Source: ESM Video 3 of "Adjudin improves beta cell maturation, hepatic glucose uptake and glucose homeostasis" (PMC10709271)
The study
The authors test what adjudin, a small molecule from a zebrafish beta cell screen and a reported chloride channel blocker, does to pancreatic beta cells and glucose handling in zebrafish, mice and human liver spheroids.

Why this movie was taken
To look at acute exposure to the drug. It shows beta cells in a living 5 dpf Tg(ins:GCaMP6s);Tg(ins:H2BmCherry) larva, kept in 5% glucose from 3 to 4 dpf and then washed; no beta cell ablation is stated. Red is H2BmCherry (histone fusion, beta cell nuclei); green is GCaMP6s, brighter when calcium rises. Confocal, one focal plane, 20x objective; the methods give about 2 s per frame. The first frame shows red and green without a label; the last shows only green, with a printed clock (24 min) and the label KCl. The text does not mention KCl; it is commonly used to depolarise cells. The text gives 10 and 50 µmol/l adjudin for this experiment; when each was added is not stated. No scale bar is visible in these two frames.

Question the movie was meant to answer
Does beta cell calcium signal change, or not, when the larva is acutely exposed to adjudin, and in which cells?

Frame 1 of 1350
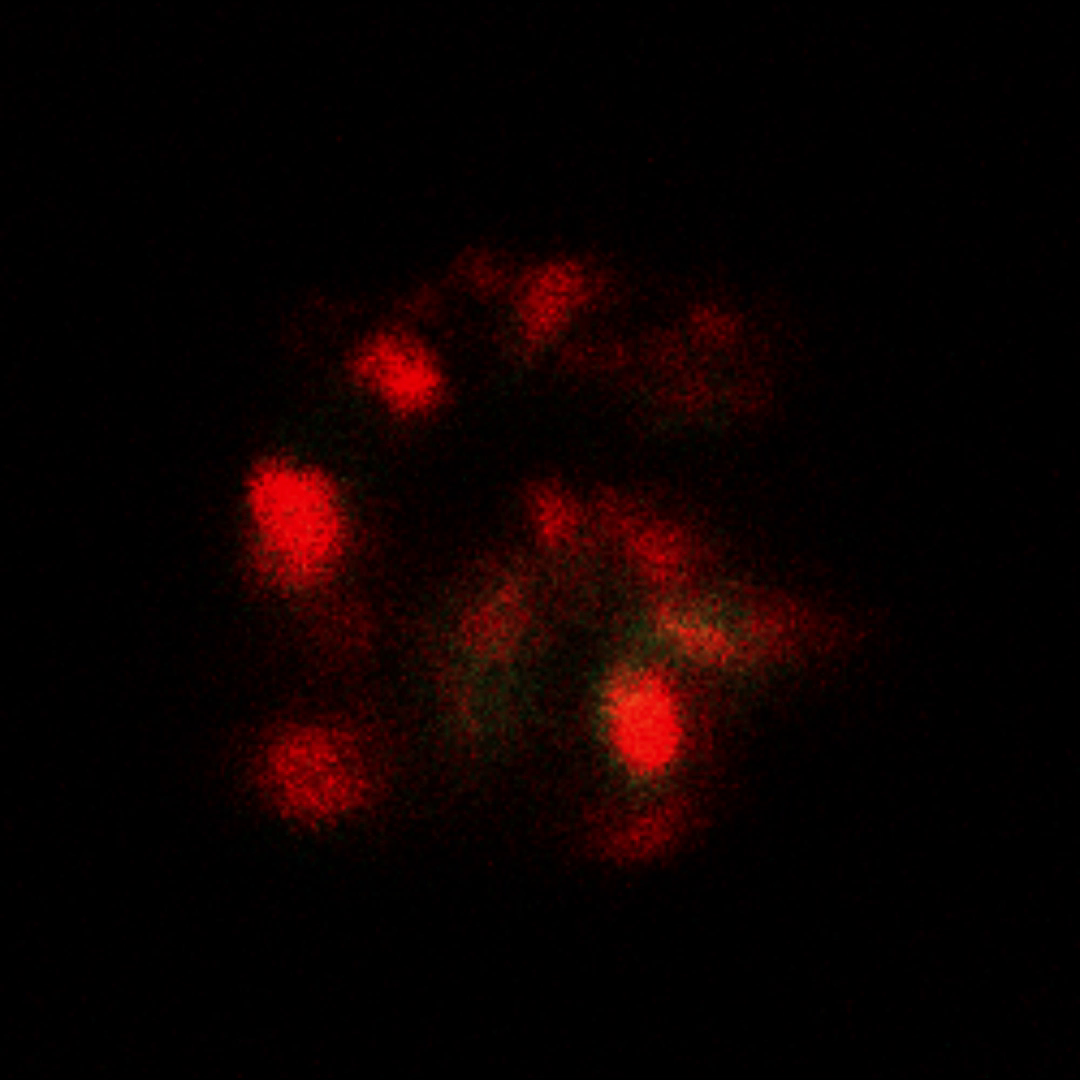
These are beta cells in the pancreatic islet of a living larva, still within reach of its own glucose, nerves and hormones. In vertebrate beta cells, glucose metabolism raises ATP, which closes KATP channels; the membrane depolarises, voltage-gated channels admit calcium, and calcium triggers insulin release. Chloride leaving the cell can add to that depolarisation, so blocking chloride channels might lower calcium. A drug acting on metabolism or calcium stores could shift it another way, and GCaMP6s would report only the net result.

The insulin promoter drives both reporters. H2BmCherry marks roughly a dozen nuclei as a loose cluster; the faint, blurred ones probably lie partly outside the focal plane. GCaMP6s is dim overall, which fits mostly low calcium in cells presumably not yet treated, though no label confirms this. The cells are not uniform: weak signal surrounds one strongly labelled nucleus deep in the cluster, a neighbouring cell beside it, and a more central cell, while the strongly labelled nuclei on the opposite edge have almost none around them. Those few cells may hold more calcium, or simply more sensor or a better focal position. One frame cannot separate these, or show whether any cell is oscillating, so each cell must serve as its own baseline.

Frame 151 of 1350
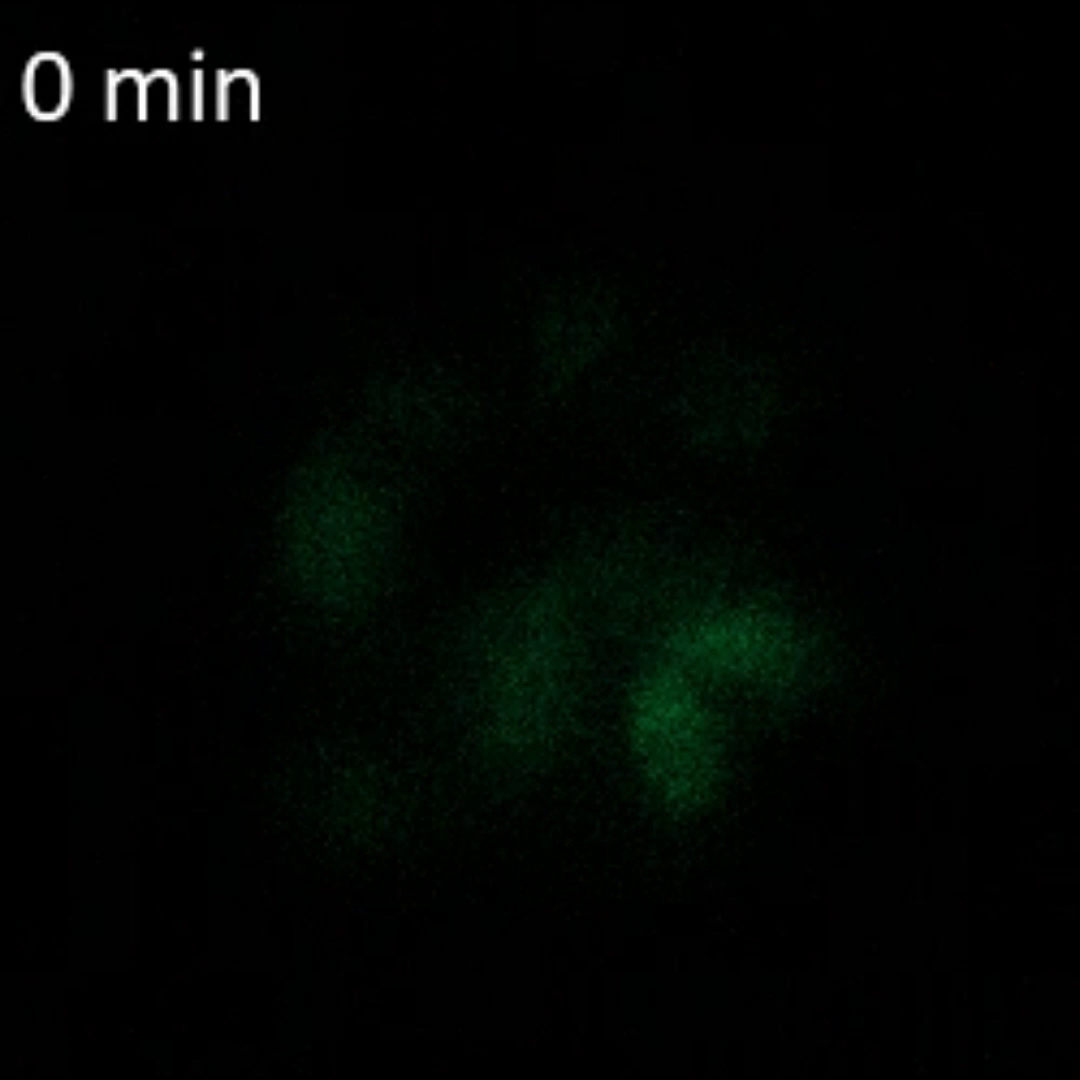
The beta cells are probably at their untreated baseline: the printed clock starts here at 0 min, no drug is named, and GCaMP6s is weak throughout the islet. The H2BmCherry view seems to have served only to identify the cells, so no calcium change can be read between the two views.

With GCaMP6s shown alone, the ranking is clearer. The deep cell with the strongly labelled nucleus and its neighbour are brightest, the central cell and one cell on the opposite edge are intermediate, and several others are barely visible. I should correct my first note: that edge cell does carry sensor, which the nuclear signal probably hid.

Other zebrafish work finds that beta cells differ in calcium activity, so the bright pair could be more active, but more sensor or better focus would look the same. The later KCl step should help show whether the dim cells can respond.

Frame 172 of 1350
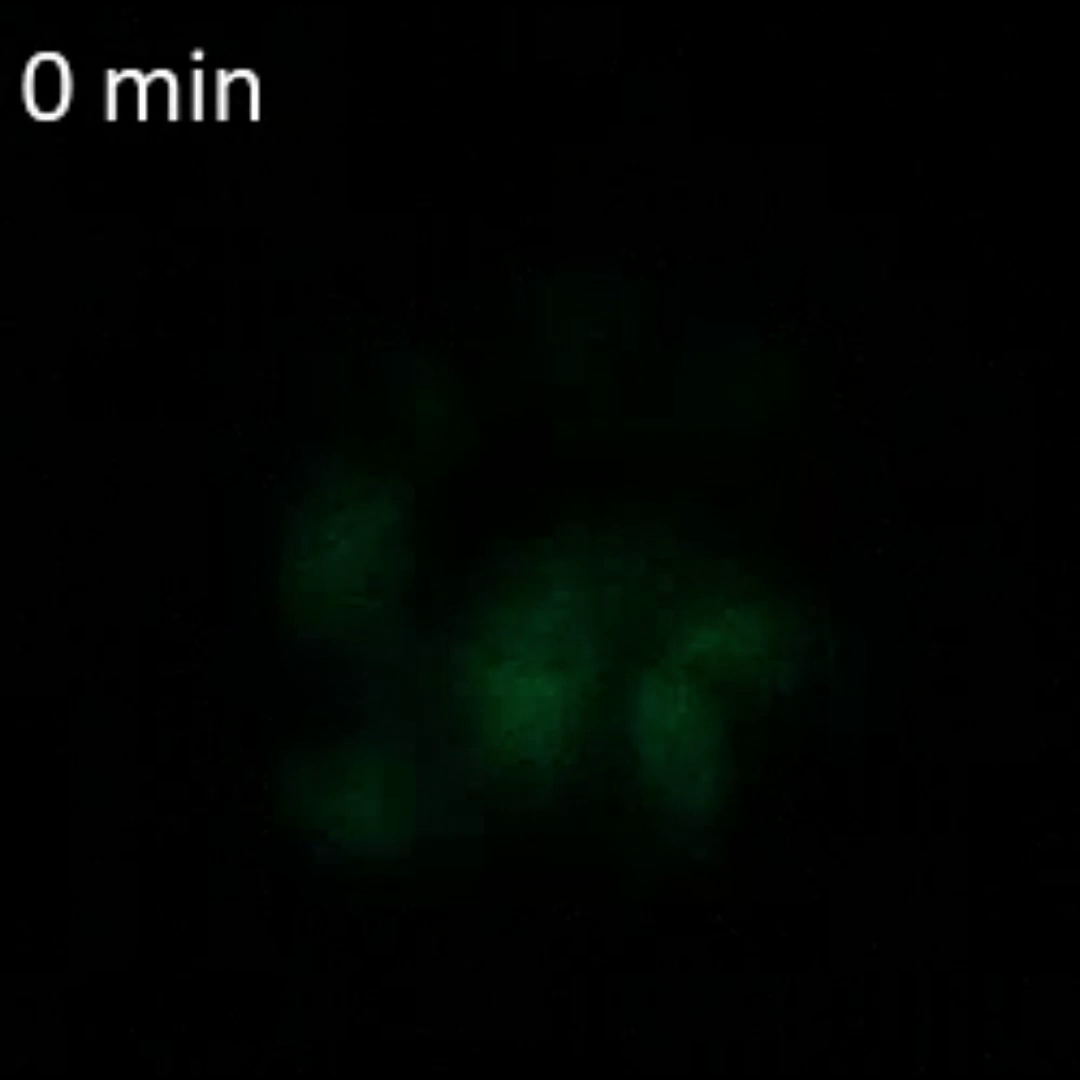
Calcium is probably rising in the central beta cell while the islet is still at baseline: the clock reads 0 min and no drug is named. The central cell brightens stepwise to about 1.7 times its first level, until it exceeds either member of the bright pair, and a barely visible cell on the opposite edge emerges slightly later. The edge cell I ranked as intermediate does not change, so the islet is not rising as one. GCaMP6s protein cannot accumulate within about 25 seconds, so sensor amount alone no longer explains the ranking I gave earlier.

In zebrafish larvae of about this age, beta cells are active and partly coupled even in basal glucose (PMC9007585). Here, voltage-gated calcium entry in individual cells is a likely source, though the movie does not show the route. A small focal shift could also contribute, since the cells at the far end of the islet fade as the near edge cell emerges. The pair loses about a quarter of its signal; only part of that step coincides with image smoothing, so some of it may be falling calcium or focus. Any adjudin effect must be judged against this moving baseline.

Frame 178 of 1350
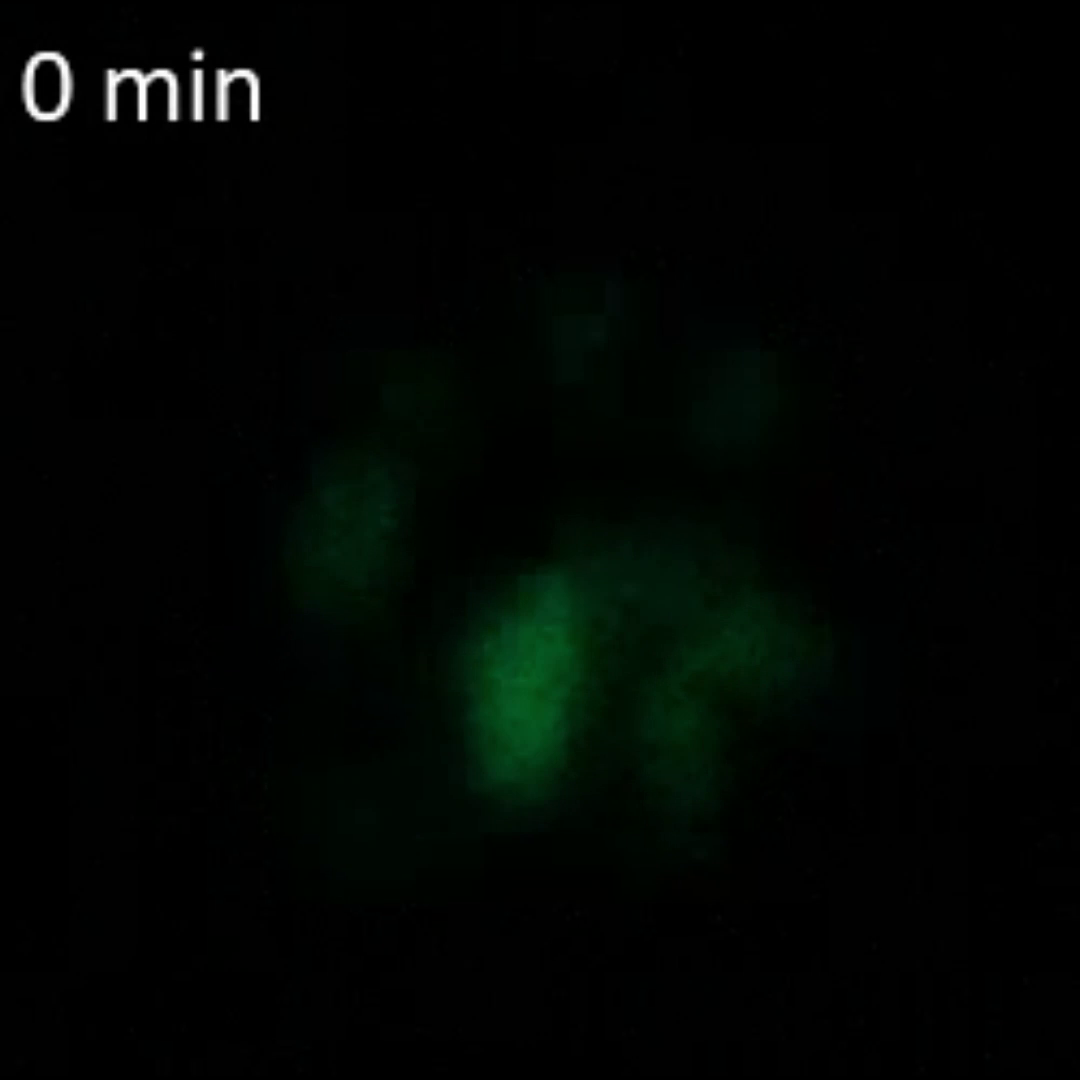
The central beta cell is very probably having a calcium transient of its own. Its GCaMP6s signal climbs well above every other cell with the clock still at 0 min, while the elongated cell of the bright pair dims slightly and its partner holds. The edge cell that had just emerged fades almost out of view as the far-end cells brighten faintly, and the intermediate edge cell stays weak. Uniform bleaching or a change in illumination would not drive cells in opposite directions.

The trade between near edge and far end suggests the islet has shifted back in focus. That shift cannot explain the central cell: the edge and far-end cells are now about as bright as in the first calcium-only view, yet the central cell is nearly three times brighter than it was then. A burst of voltage-gated calcium entry in one cell would explain this, and it argues against tight electrical coupling across the islet at this moment. With no drug named, I would not credit adjudin.

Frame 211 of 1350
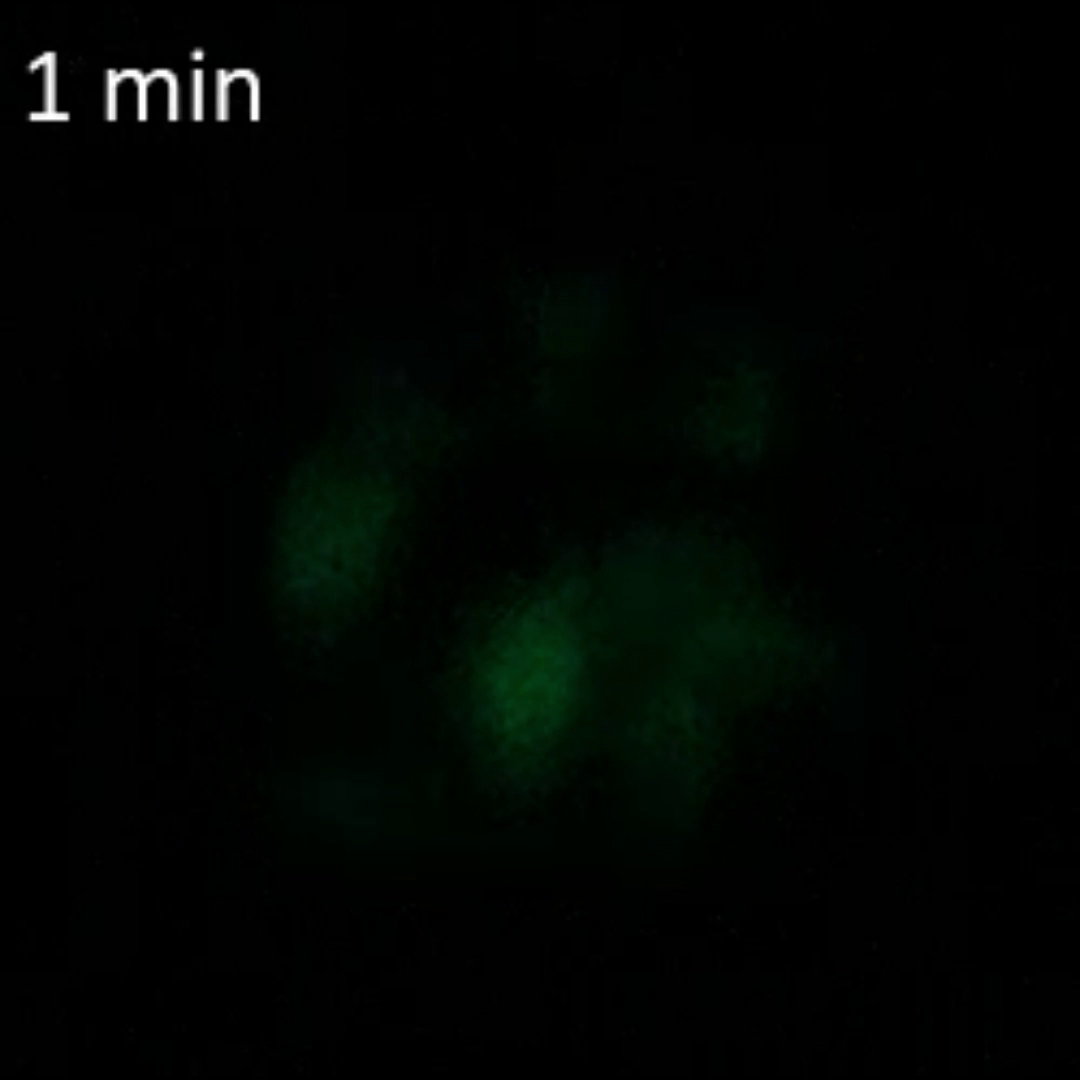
The central beta cell is probably ending its calcium transient. Its GCaMP6s signal holds high, with small fluctuations, for most of this interval, then falls clearly within the last few frames, though it remains the brightest cell. A long plateau followed by a quick drop fits sustained depolarisation ending: voltage-gated channels would close, and pumps and exchangers would clear calcium. That makes my "burst" better described as a prolonged elevation.

The former bright pair dims earlier and more gradually and shows no recovery as the central cell falls, while the intermediate edge cell stays about level. These different time courses argue against bleaching or an illumination change acting on the whole islet, and again suggest that the cells are not tightly synchronised here. Slight changes in cell outline and position mean tissue movement could contribute to the late drop.

The clock reads only 1 min and no drug is named, so a fall in one cell is not evidence that adjudin lowers calcium.

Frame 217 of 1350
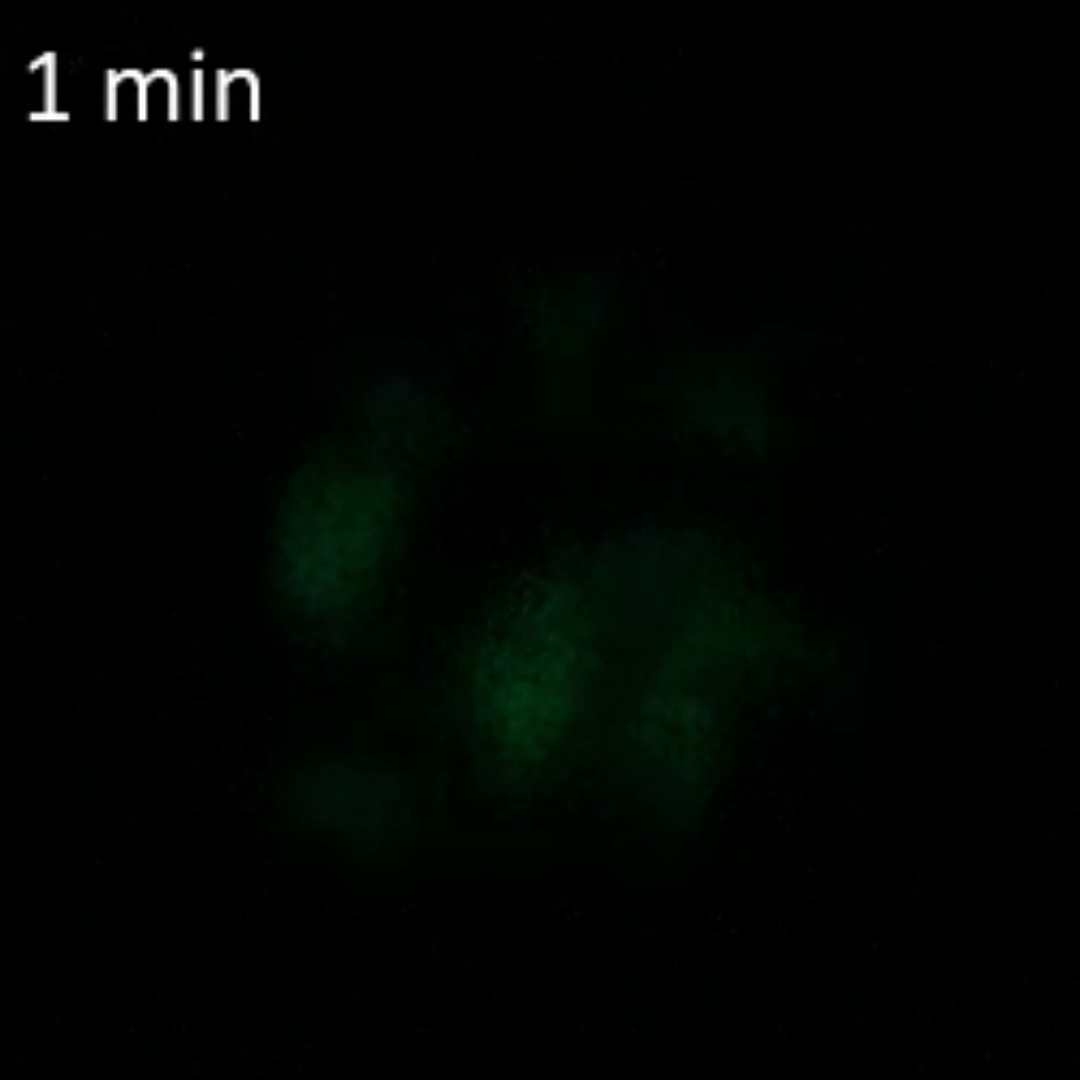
The central beta cell has now largely finished its calcium transient. Its GCaMP6s signal keeps falling over these few frames until it is about level with the intermediate edge cell, which holds steady, so the cell that dominated the islet no longer stands out. The decline over several seconds is what I would expect if calcium entry has stopped and pumps and exchangers are clearing the cytosol, with GCaMP6s's own slow calcium release adding some delay.

The fall is uneven: the end of the cell nearest the islet's interior dims first, while the opposite end keeps signal longer. A small tilt or focal shift could do this, so I would not read it as a calcium gradient within the cell.

The former bright pair stays weak and does not take over. Several dim cells still give faint signal when the contrast is raised, so they do carry some sensor. With no drug named, this is probably spontaneous recovery, and adjudin need not be involved.

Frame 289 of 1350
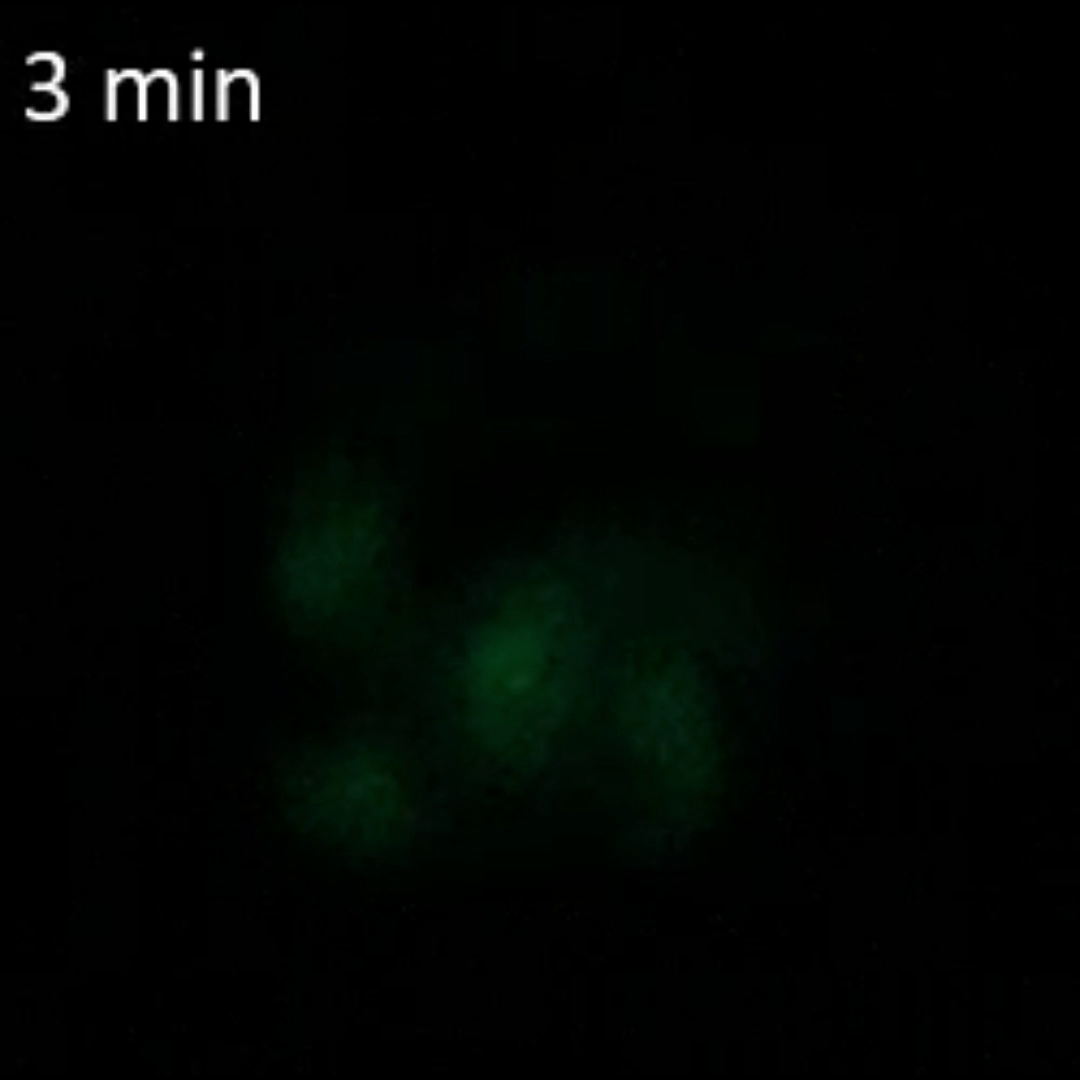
The islet is probably shifting through the focal plane, so calcium is harder to read here. The central beta cell first dims further and almost disappears. It then returns weakly, fades again, and ends bright. The edge cell that had faded earlier does roughly the reverse: it is strong when the central cell is lost and weaker when it returns, while a small cell near the intermediate edge cell briefly reappears with the central cell. Cells changing together this way, with outlines altering, fit tissue moving between depths, perhaps from gut motility nearby, better than reciprocal calcium signalling.

Two comparisons still point to calcium in the central cell. Early in this interval the edge and far-end cells look as they did during its first elevation, yet the central cell has less than half its peak signal, so that elevation really ended. At the close, the edge cell is about as bright as it was some 20 seconds earlier and the far-end cells are no brighter, yet the central cell has nearly doubled, so a new calcium rise has probably begun. The clock reads 3 min with no drug named, so nothing here can be assigned to adjudin.

